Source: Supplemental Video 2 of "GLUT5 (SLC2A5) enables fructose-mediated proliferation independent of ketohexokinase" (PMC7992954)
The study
The authors ask what lets human cancer cell lines use the sugar fructose, compared with glucose, for growth. They kept PC3 cells (a human metastatic prostate cancer line) for more than 20 passages in high-fructose, low-glucose medium, then in fructose without glucose; these are called "trained" cells. The original PC3 line, kept in medium without fructose, is called "parental".

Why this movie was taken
It is one condition of a competition assay in which both populations share a well. Parental cells carry a red fluorescent reporter (PC3-red; the plasmid listed in the methods encodes tdTomato); trained cells are unlabelled. 20,000 of each were seeded in a well of a 6-well dish, here in medium with 10 mM glucose; a companion video uses 10 mM fructose. Single panel: IncuCyte live imaging, phase contrast (grey) overlaid with red fluorescence. The printed clock runs from day 0, 0:00 to day 4, 4:01. Scale bar 300 µm; the printed field size is 1.70 x 1.27 mm, but the picture looks cropped in height.

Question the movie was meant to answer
In glucose medium, how do the numbers of red and unlabelled cells compare over about four days?

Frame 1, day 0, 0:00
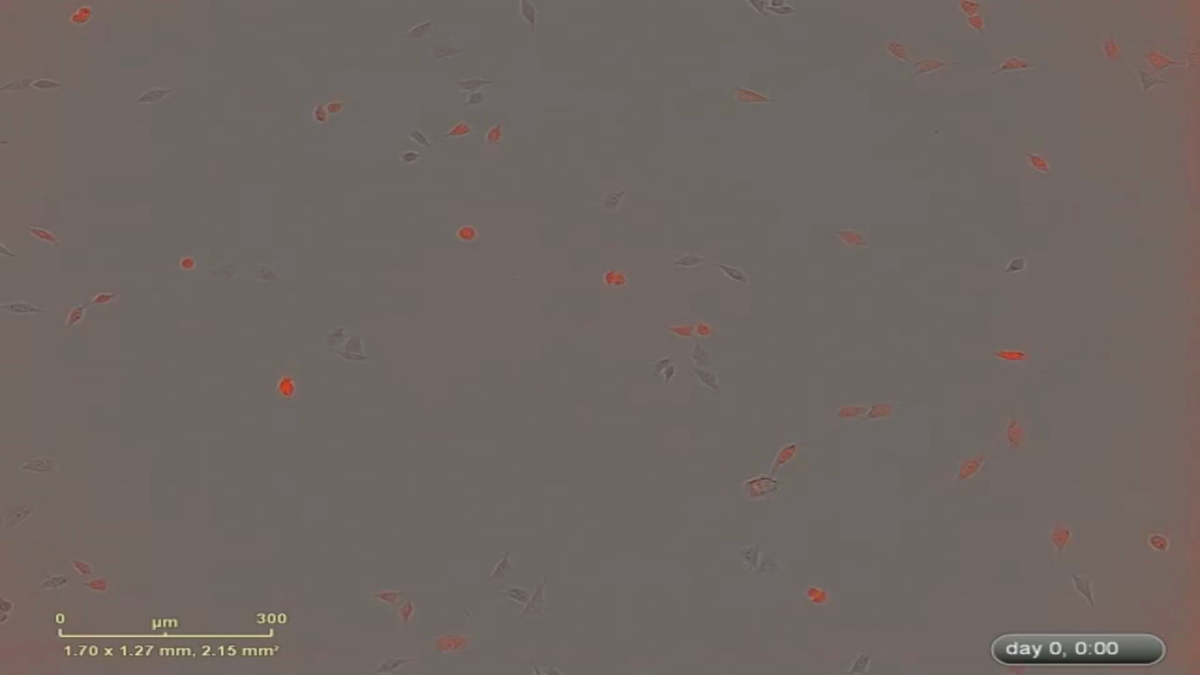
Two lineages of one human prostate cancer line share this dish and its medium: parental PC3 cells, marked by tdTomato, and unlabelled fructose-trained descendants. The reporter identifies ancestry rather than sugar use, and because it is inherited at division, each population can be followed by counting.

Cancer cells generally import glucose through GLUT-family transporters, and hexokinase traps it for glycolysis, supplying ATP and biosynthetic carbon. Fructose usually enters less readily, often through GLUT5, and is phosphorylated by ketohexokinase or hexokinase (PMC11070519). With 10 mM glucose available, the parental cells have their accustomed fuel, so the experiment asks whether long fructose training leaves the trained cells faster, slower or equal in growth. Any labelling cost could also affect the outcome.

The contest starts nearly balanced, with roughly 45 cells of each type in view, matching the equal seeding. Most cells of both lineages have attached and spread into spindles or polygons, with wide bare substrate between them, so contact and crowding should barely limit growth yet. A few labelled cells are round and intensely fluorescent, probably because they are thicker; they could be entering mitosis or still incompletely spread. Close pairs may be recent sisters, but one frame cannot distinguish division from chance settling.

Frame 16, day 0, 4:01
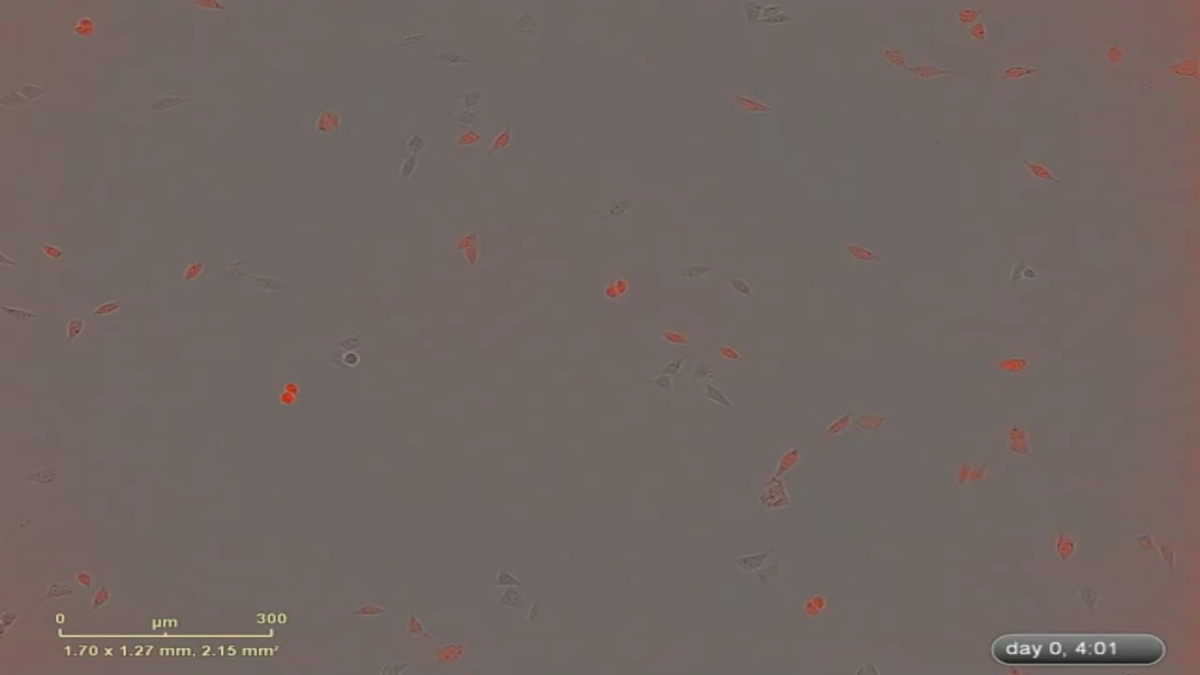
Both lineages are already cycling in glucose. One flat parental spindle at the right rounds up and brightens by 1:11, then by 4:01 has been replaced by two adjacent, spread cells. That is a complete division: mitotic cells loosen their adhesions and stiffen their actomyosin cortex into a sphere, then daughters re-adhere after cytokinesis. Two labelled cells that were round at the start have likewise become pairs, supporting the mitotic reading, whereas another simply flattened into a single spindle.

Several intense, rounded doublets have barely spread in four hours. They are longer-lived than a typical mitosis, so they may be poorly attached or stressed sisters.

Among trained cells, one compact single cell at the right has apparently divided by 1:11: a tight pair takes its place, and by 4:01 one daughter has spread while the other is still round. Another trained cell, in a small cluster, has become round and phase-bright, probably entering mitosis, though detachment or death could look similar.

Cells also migrate, as a touching parental pair has separated. These few divisions are too early to show any growth advantage.

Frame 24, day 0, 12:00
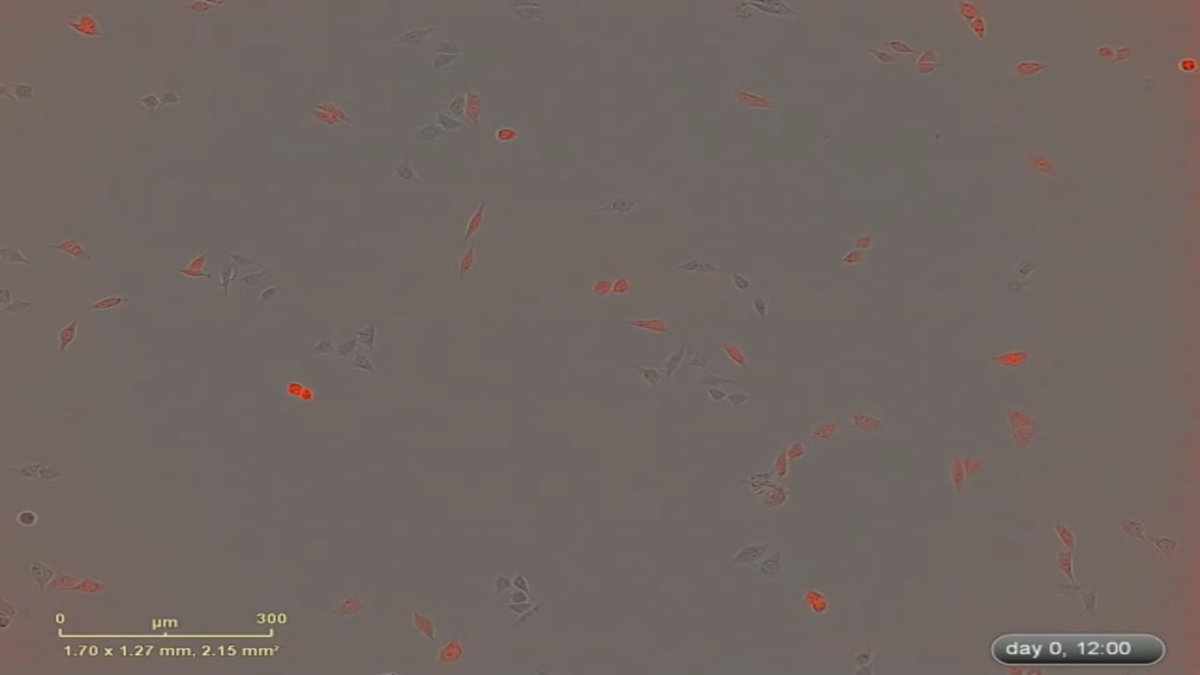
Both lineages keep dividing in glucose. The trained cell that was round and phase-bright at 4:01 was in mitosis: by 8:01 spread cells have replaced it in a cluster of four, with no dead remnant. In the central trained group, two small, dark, rounded sisters at 8:01 flatten into separate polygons by 12:00, and other single trained cells have become pairs. Among parental cells, at least three singles become adjacent pairs, and two former spindles, one beside the upper trained cluster and one at the upper-right edge, are now compact and bright, probably entering mitosis.

Most of the intense parental doublets were slow to spread rather than failing, which softens my earlier suggestion of stress. Several flatten or elongate, and their tdTomato signal dims, probably as the same reporter spreads through a thinner cell. Two doublets are compact at 12:00: the brightest on the left, which has not spread, and one at the lower centre, which had begun to flatten by 8:01 and then drew in again, so its hold on the substrate is probably still weak.

Daughters mostly stay near each other, so small family clusters are forming while ample substrate remains open. Neither lineage has a clear lead yet.

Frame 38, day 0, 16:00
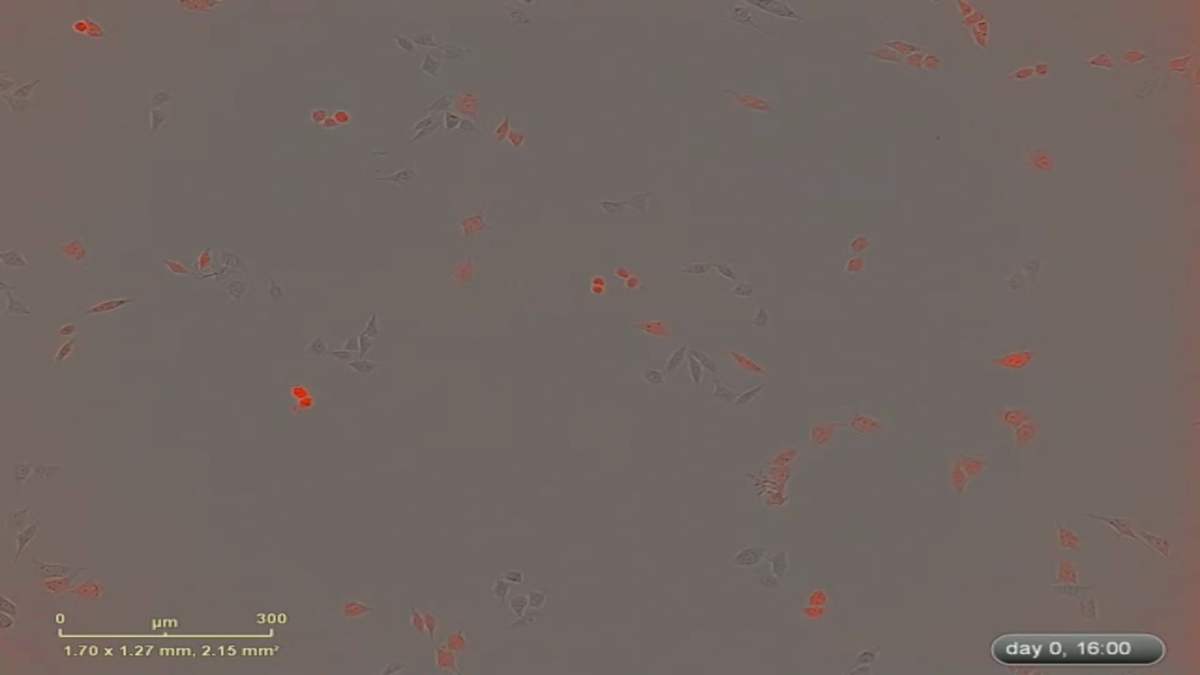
Parental cells go through a burst of divisions. In the central pair, both sisters divide within the same four hours, leaving two tight doublets. Such near-synchrony is common in related cells: cycle lengths are similar between sisters in many cell types (PMC7018508), probably because they inherit similar cell size and cell-cycle regulators. The compact, bright parental cells seen at 12:00 near the upper trained cluster and at the upper-right edge have each become two, confirming mitosis. Several flat parental singles also become pairs.

Trained cells divide too: a round, phase-bright cell at the left edge is replaced by what appear to be two spread daughters, a lone central cell becomes a pair, and the left-central cluster gains at least one member. I can pick out more parental divisions here, but one interval could reflect chance cell-cycle phase rather than faster growth on glucose.

Two parental spindles left of the central pair, sisters born in the first hour, broaden and dim without dividing. The brightest doublet, on the left, still fails to spread, so stress or weak adhesion remains possible for that pair, whereas the lower-centre doublet has begun to flatten.

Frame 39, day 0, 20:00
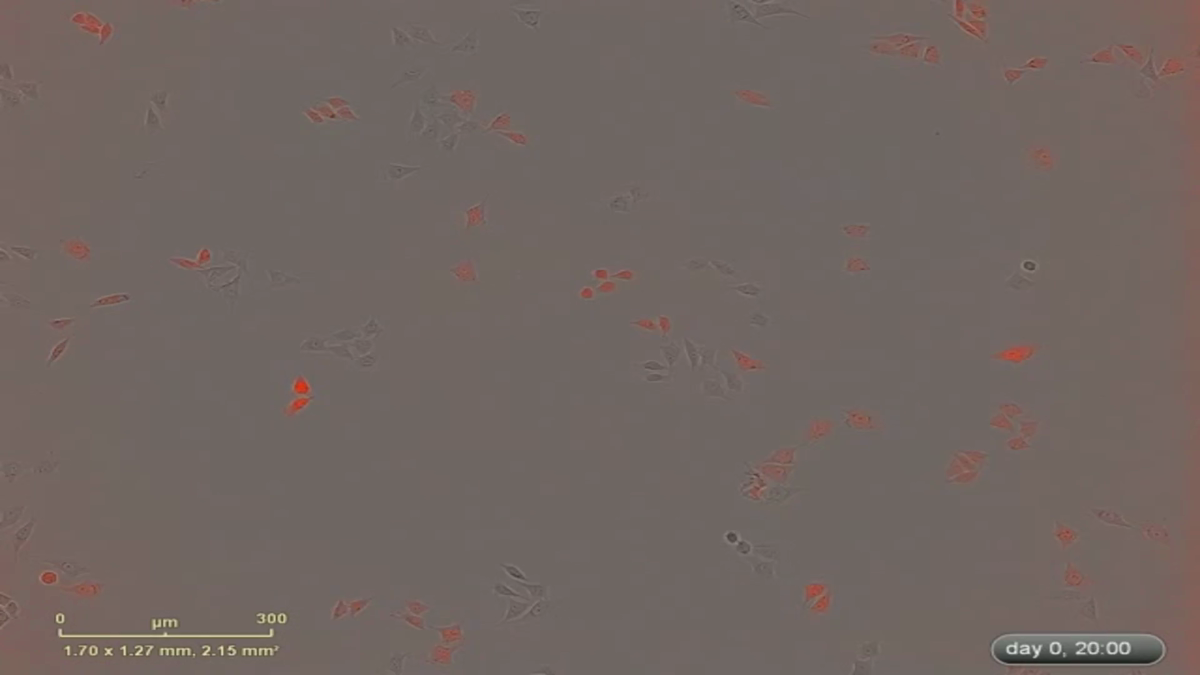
Parental cells complete the divisions begun in the previous interval and start new ones. The two central sister doublets flatten into four spread cells, so both siblings' divisions yielded daughters that re-adhered. At the right, a parental pair becomes four, again consistent with closely timed sister cycles, and the neighbouring pair becomes at least three. A central spindle and a lower-left single each become pairs, while a parental cell at the far lower left rounds up, probably for mitosis.

Trained cells are cycling too. Two small, rounded cells now touch beside the lower central trained group, probably fresh sisters, and one member of a right-hand pair is round and phase-bright. A single cell beside the central trained cluster also appears to have become two.

The persistent intense parental doublet finally spreads into two angular cells, so lasting failure to attach was the wrong reading; it was slow. Parental divisions still look more frequent, but uneven cycle phase could explain that.

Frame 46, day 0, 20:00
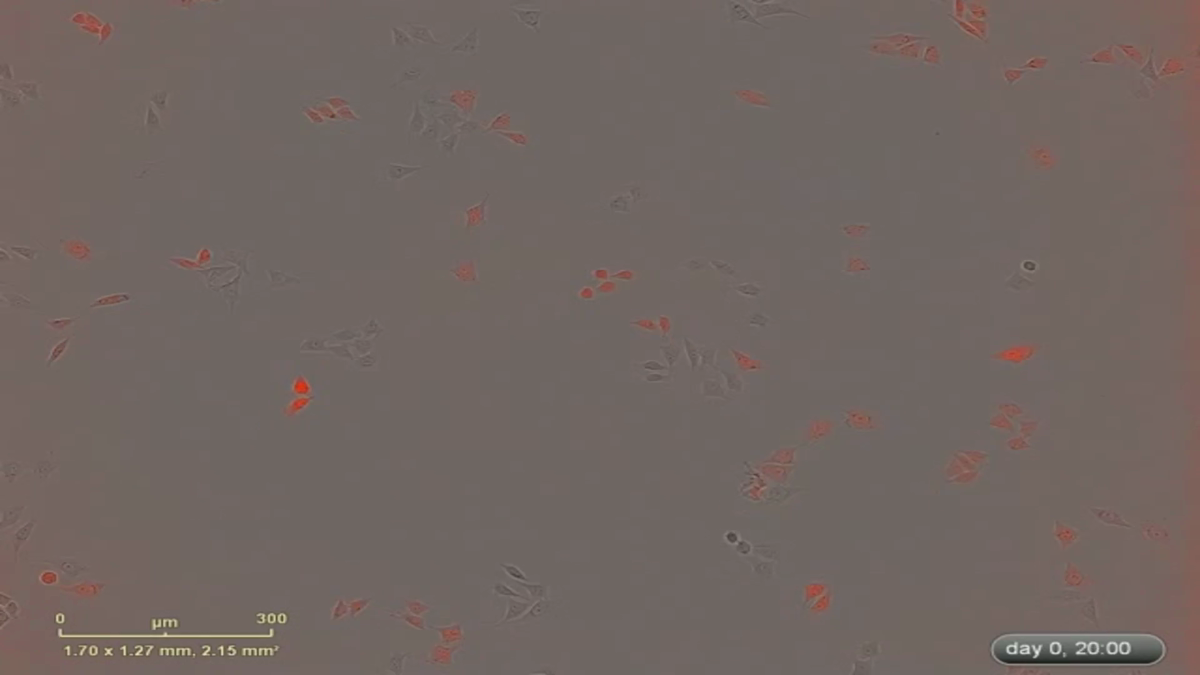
Neither population visibly changes here, because the clock stays at day 0, 20:00 and every cell holds its place and shape. The still-rounded parental cell at the far lower left and the phase-bright trained cell in the right-hand pair therefore say nothing about how long mitosis lasts; whether they divide remains open.

The pause does allow a rough tally. Each lineage now has about 75 cells in view, up from roughly 45, although faint, overlapping unlabelled cells make the trained count less certain. That is most of one doubling in 20 hours for both, so the apparently more frequent parental divisions I noted have not yet produced a clear lead, and bright labelled cells may simply be easier to follow. Trained cells have evidently kept the ability to proliferate in glucose medium after fructose training, probably by returning to glucose-fed glycolysis, though cell number alone cannot show which fuel they burn.

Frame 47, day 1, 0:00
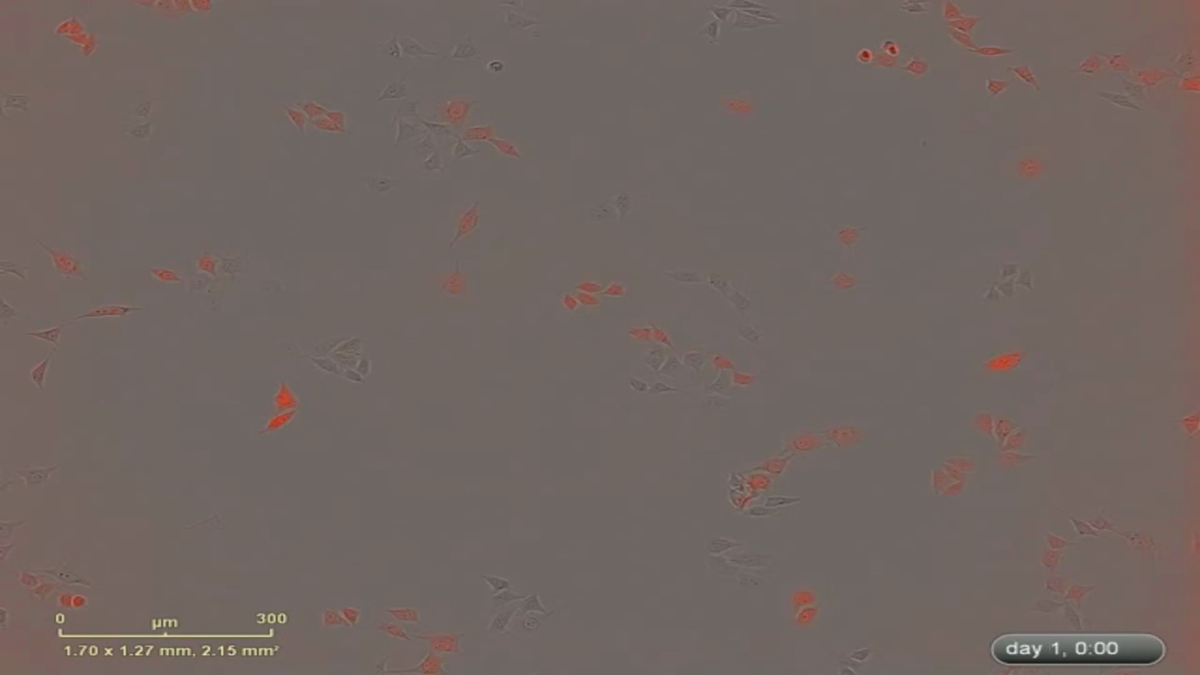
Both lineages finish the mitoses left open at 20:00. The rounded parental cell at the far lower left and its flat neighbour have given way to four labelled cells, two spread and two still a tight, bright doublet, so both probably divided. The phase-bright trained cell in the right-hand pair also divided: that pair is now a cluster of about four, suggesting its partner divided too. The rounded trained sisters near the lower centre have flattened, as daughters do when they rebuild adhesions after cytokinesis.

New parental pairs replace single cells beside the central trained group and at the lower right. Two members of the upper-right parental cluster are now round and intense, probably entering mitosis together, while a trained cell near the upper centre is round and phase-bright.

Other cells, including the brightest parental pair, only change shape. Divisions in both populations suggest that neither is clearly limited by fuel or space, and no decisive lead has emerged.

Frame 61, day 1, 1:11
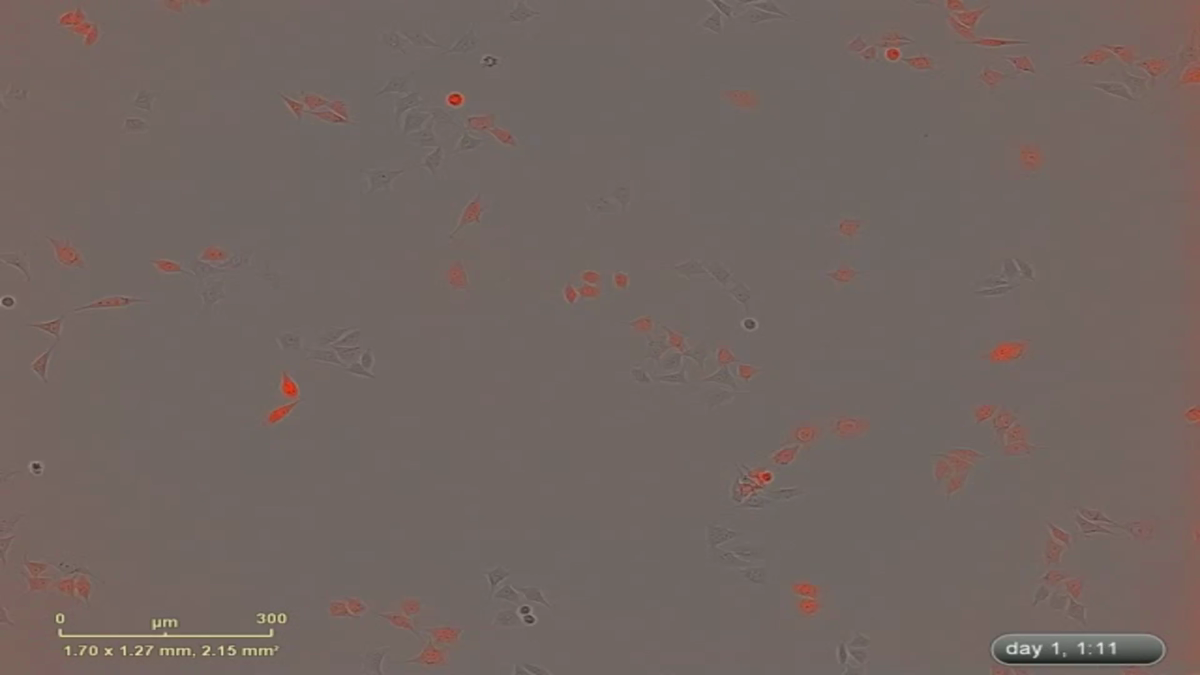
Trained cells enter mitosis in a small wave. Within 71 minutes, single spread cells at the left edge and at the lower end of the central chain are replaced by compact, phase-dark spheres. In the lower central trained group, a rounded member becomes a tight doublet, probably just past cytokinesis. Another compact, two-lobed body near the left edge could be newly cleaved sisters, or a shrinking, dying cell.

Parental cells round up too: a flat cell above the upper trained cluster and one in the mixed lower-right cluster turn spherical and intense, probably because the same tdTomato is gathered into a thicker body. The two rounded upper-right parental cells were not tightly synchronous: one has apparently given two small, spreading daughters, while the other (or a neighbour) is still round. The lower-left doublet has flattened.

The round upper-central trained cell is now irregular in outline; cleavage, blebbing or delayed mitosis are all possible. Trained cells are clearly not dividing less here, weakening any impression of parental dominance.

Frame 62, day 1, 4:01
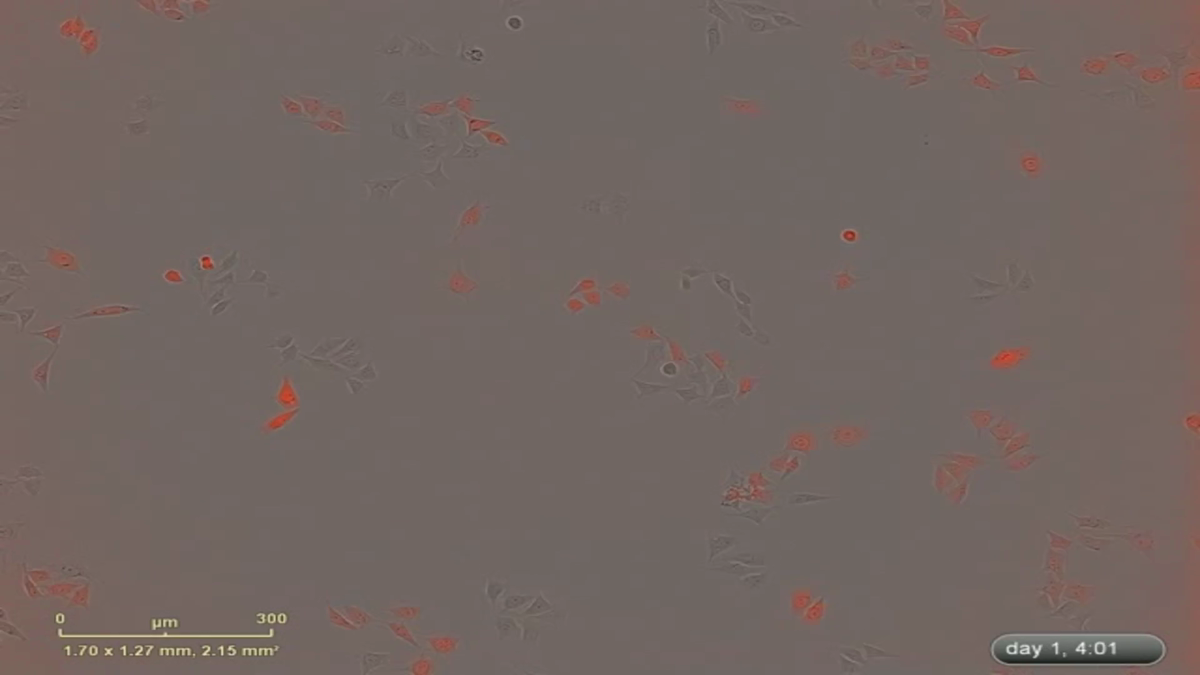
Both lineages carry their last wave of mitoses through to spread daughters in under three hours, so cell division and re-adhesion are proceeding efficiently in glucose. The trained spheres at the left edge and at the end of the central chain have given way to small, flat cells, and the doublet in the lower central group has flattened. The two-lobed body near the left edge has also spread into separate cells, so it was probably newly cleaved sisters rather than a dying cell.

The rounded parental cells in the upper trained cluster and the mixed lower-right cluster have each been replaced by two spread labelled cells, and the upper-right parental family is now about eight.

New cells enter division on both sides: a lone parental cell rounds up, another becomes a tight, bright doublet, and two trained cells turn spherical. The irregular upper-central trained cell still has not spread, making blebbing, death or failed mitosis more likely than ordinary cleavage.

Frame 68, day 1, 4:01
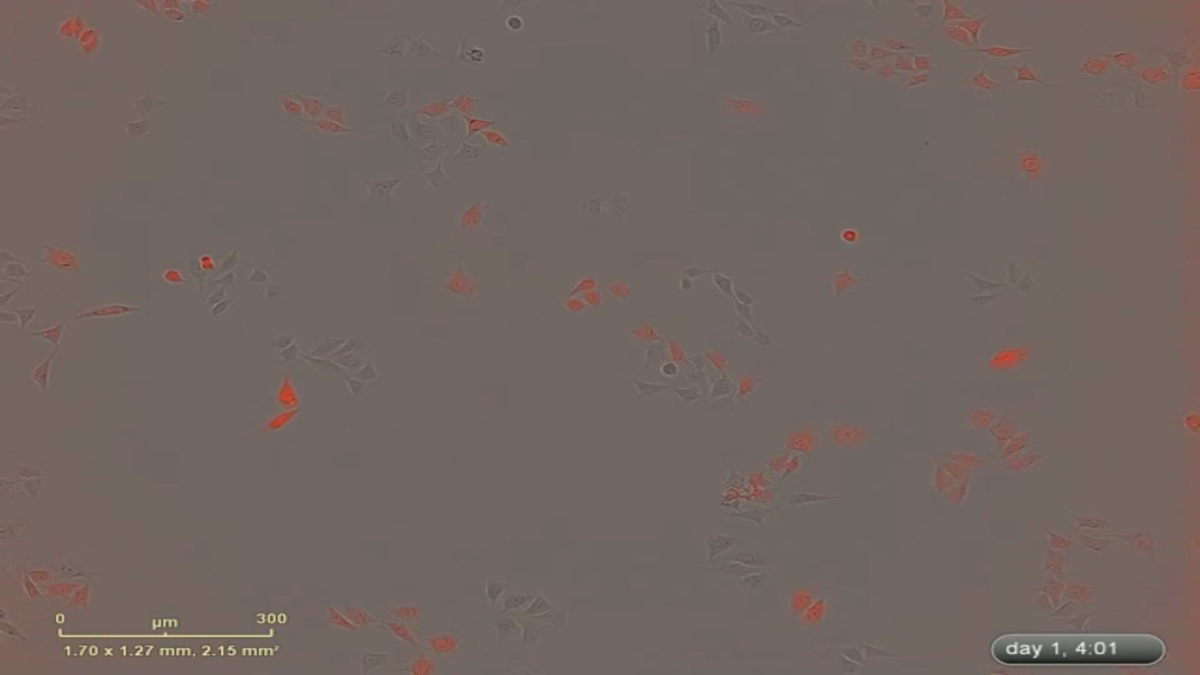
Neither lineage visibly changes, because the clock stays at day 1, 4:01 and every cell keeps its place and shape. The lone spherical parental cell and the round trained cell in the central mixed cluster therefore remain unresolved as mitoses. The irregular upper-central trained cell gains no further evidence for death or failed division, since no time has passed.

A fresh tally puts each lineage at very roughly 90 to 100 cells in view, up from about 45 at the start, with the trained count again less certain. That is a little over one doubling in 28 hours, implying a net doubling time of roughly a day for both. Trained cells are therefore keeping pace in glucose, probably because fructose training left their glucose uptake and glycolysis sufficient for growth. A modest difference could still hide within counting error, and would become clearer only as later generations compound it.

